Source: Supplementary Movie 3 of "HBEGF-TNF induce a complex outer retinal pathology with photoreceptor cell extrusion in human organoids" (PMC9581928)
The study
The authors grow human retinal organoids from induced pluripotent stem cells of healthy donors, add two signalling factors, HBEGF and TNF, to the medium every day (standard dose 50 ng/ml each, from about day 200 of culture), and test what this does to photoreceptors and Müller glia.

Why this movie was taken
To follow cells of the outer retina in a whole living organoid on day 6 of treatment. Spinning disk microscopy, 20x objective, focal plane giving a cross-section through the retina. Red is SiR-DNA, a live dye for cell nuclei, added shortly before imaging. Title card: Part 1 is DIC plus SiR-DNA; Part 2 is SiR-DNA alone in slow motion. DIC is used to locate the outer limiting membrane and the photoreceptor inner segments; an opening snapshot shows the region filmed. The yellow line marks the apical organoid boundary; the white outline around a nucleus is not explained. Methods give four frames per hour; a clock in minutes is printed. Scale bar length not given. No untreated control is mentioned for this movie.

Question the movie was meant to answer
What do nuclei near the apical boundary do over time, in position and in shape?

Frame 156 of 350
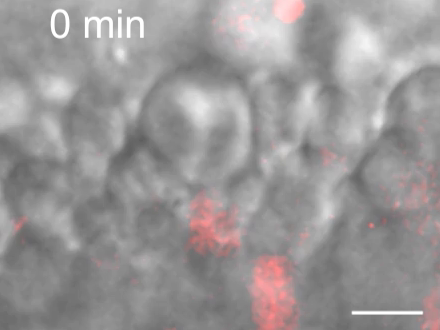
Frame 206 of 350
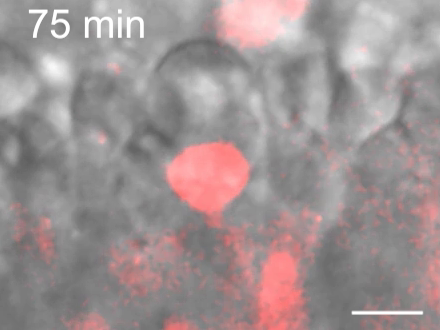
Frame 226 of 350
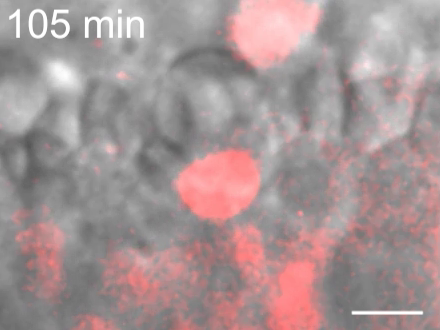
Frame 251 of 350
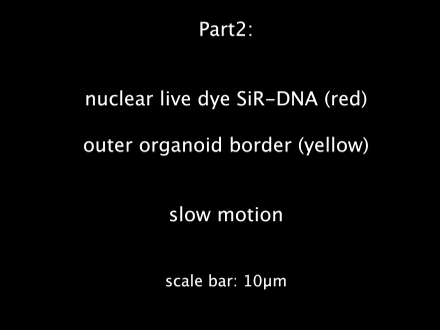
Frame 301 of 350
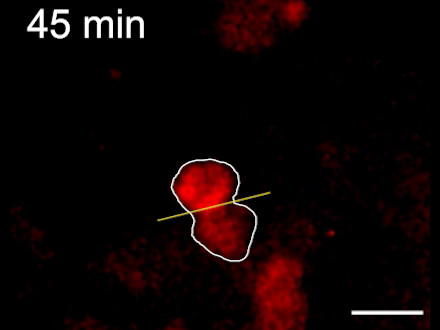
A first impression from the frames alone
An intact nucleus passes as a dumbbell through a constriction that stays at nearly one tissue depth. Seen: the nucleus is notched at 15 min, has two lobes at 30-45 min, most of its outlined area is apical by 60 min, and only a stub is left at 75 min. The waist keeps almost the same depth while nuclear material moves through it. Outlined area does not fall. Established: adherens junctions between Müller glia and photoreceptors form a belt at this level. Inference: the junctional belt stays closed around the cell and the nucleus deforms through it, so loss of a photoreceptor would not need a wide hole in the outer limiting membrane. The redrawn yellow line is not independent evidence, but the waist is visible in the dye itself.

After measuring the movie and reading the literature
Nucleus turns hourglass-shaped while leaving the retina
In a treated human retinal organoid, two of two filmed photoreceptor nuclei briefly took on an hourglass shape at the retina's outer border while being pushed out, which the authors themselves report and link to cell junctions by electron microscopy.

The key step of the first reader's idea, that the junction ring stays closed around the leaving cell, cannot be tested in this movie: no junction is labelled, there is one optical plane, and frames are 15 min apart. The fixed-depth observation that feeds it is only partly upheld.

What is seen: a photoreceptor nucleus under the retina's outer border, beneath a plump inner segment, appears on the outer side within about 75 minutes. In between it is hourglass-shaped. This holds in the dye itself in 2 of 2 filmed events, Movies 3 and 2, but both come from one organoid.

The drawn outlines make the shape look crisper than it is. Within the outline, the share beyond the border climbs 0, 0.20, 0.35, 0.49, 0.75, 0.90, 1, and area does not fall overall (86 to 98 um2, dip to 78, peak 111). The outline waist at 30-60 min is 5.1-6.8 um wide and lies on the yellow line, not clearly basal to it. In dye alone the waist is clear only at 45 min (4.5 um between 8.6 and 6.3 um lobes), shallow at 30 min and mostly a taper at 60 min. The line keeps within about 2 um from 15 to 75 min, but was drawn about 4 um away at 0 min. In Movie 2 it jumps about 39 px as the waist appears. The line probably follows the waist, so its constancy is weak evidence.

Brightness does not help. The dye rises nearly eightfold and saturates, and the apical lobe is over twice as bright as the basal one, so neither transfer of material nor an intact nucleus can be proven. Overlap and tilt remain minor rivals.

The source paper reports the finding. It says nuclei transiently take an hourglass shape, suggesting squeezing through the limiting membrane, and shows this movie as Fig 3c; the legend repeats it. Electron microscopy of fixed tissue shows an hourglass nucleus with junctions at its waist and extruding necks flanked by junctions. Figs 2 and Supplementary 5 show the displaced cells beyond the actin-marked border. Nuclear deformation at the membrane level is thus the best account, about 80%.

A belt that never opens widely agrees with the fixed images and with barrier-preserving extrusion elsewhere, and contrasts with Nrl-/- mice, where cells protrude through stained gaps. It remains inference, about 35%. What is left as new is a few numbers.

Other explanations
1. Two nuclei overlapping, dim basal and bright apical: about 8%. For: lobes differ up to about 2.3-fold at 45-60 min, signal not conserved, faint streak remains. Against: reciprocal lobe areas, Movie 2, single hourglass nucleus by CLEM.
2. Tilt or drift into focus: about 10% as main cause, likelier as a contributor to brightening. For: single plane, frame shifts up to 16 px. Against: the waist sits at the border while the apical share rises to 1.
3. Drawn outline makes the waist: rejected as sole cause (unmarked Part 1 dye at 45 min); accepted as exaggeration at 15 and 60 min and in Movie 2. Drawn line makes the depth look constant: not rejected.
4. Active actomyosin squeeze by the cell or its neighbours in place of a passive belt: not separable; the paper's summary lists blebbistatin as blocking extrusion.
5. A wide break in the limiting membrane, as in Nrl-/- mice: less favoured given the narrow waist, not excluded.

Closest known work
Nearest: PMC9581928 (opened, source): same movie, same event, same explanation, plus CLEM. Left as new: only the width, depth and area numbers, and the untested closed-belt idea.
PMC8860846 (opened, review): epithelial extrusion squeezes cells out without disrupting the barrier; not retina, no nuclear waist in the passages read.
PMC3299663 (opened): Nrl-/- photoreceptors protrude through gaps in ZO-1/beta-catenin staining; a contrasting open gap, groups of cells, fixed tissue.
PMC10597801 (opened): CRB1 knockout organoids have more photoreceptor nuclei above the OLM; same end state, passage not filmed in the passages read.
PMC8356022 (opened, no match for OLM terms; abstract read): dynein-driven apical nuclear moves in developing mouse photoreceptors, reported as positioning within the layer.
PMC11338266, PMC8177636 (abstracts only): nuclei deform in constrictions.

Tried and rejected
Fixed-threshold segmentation of Part 1 merged the nucleus with background and neighbours; replaced by half-maximum widths. Conservation of summed dye as a transfer test fails. One yellow-line fit at 30 min in a check was spoiled by stray pixels and refitted in a check. Fixed depth tested in Movie 2 and not upheld across the passage; drift there is also rough, from DIC texture. Movie 2's scale bar (109 px for a stated 20 um) makes nuclei near 20 um against 12 um in Movie 3, so Movie 2 is given in pixels only.

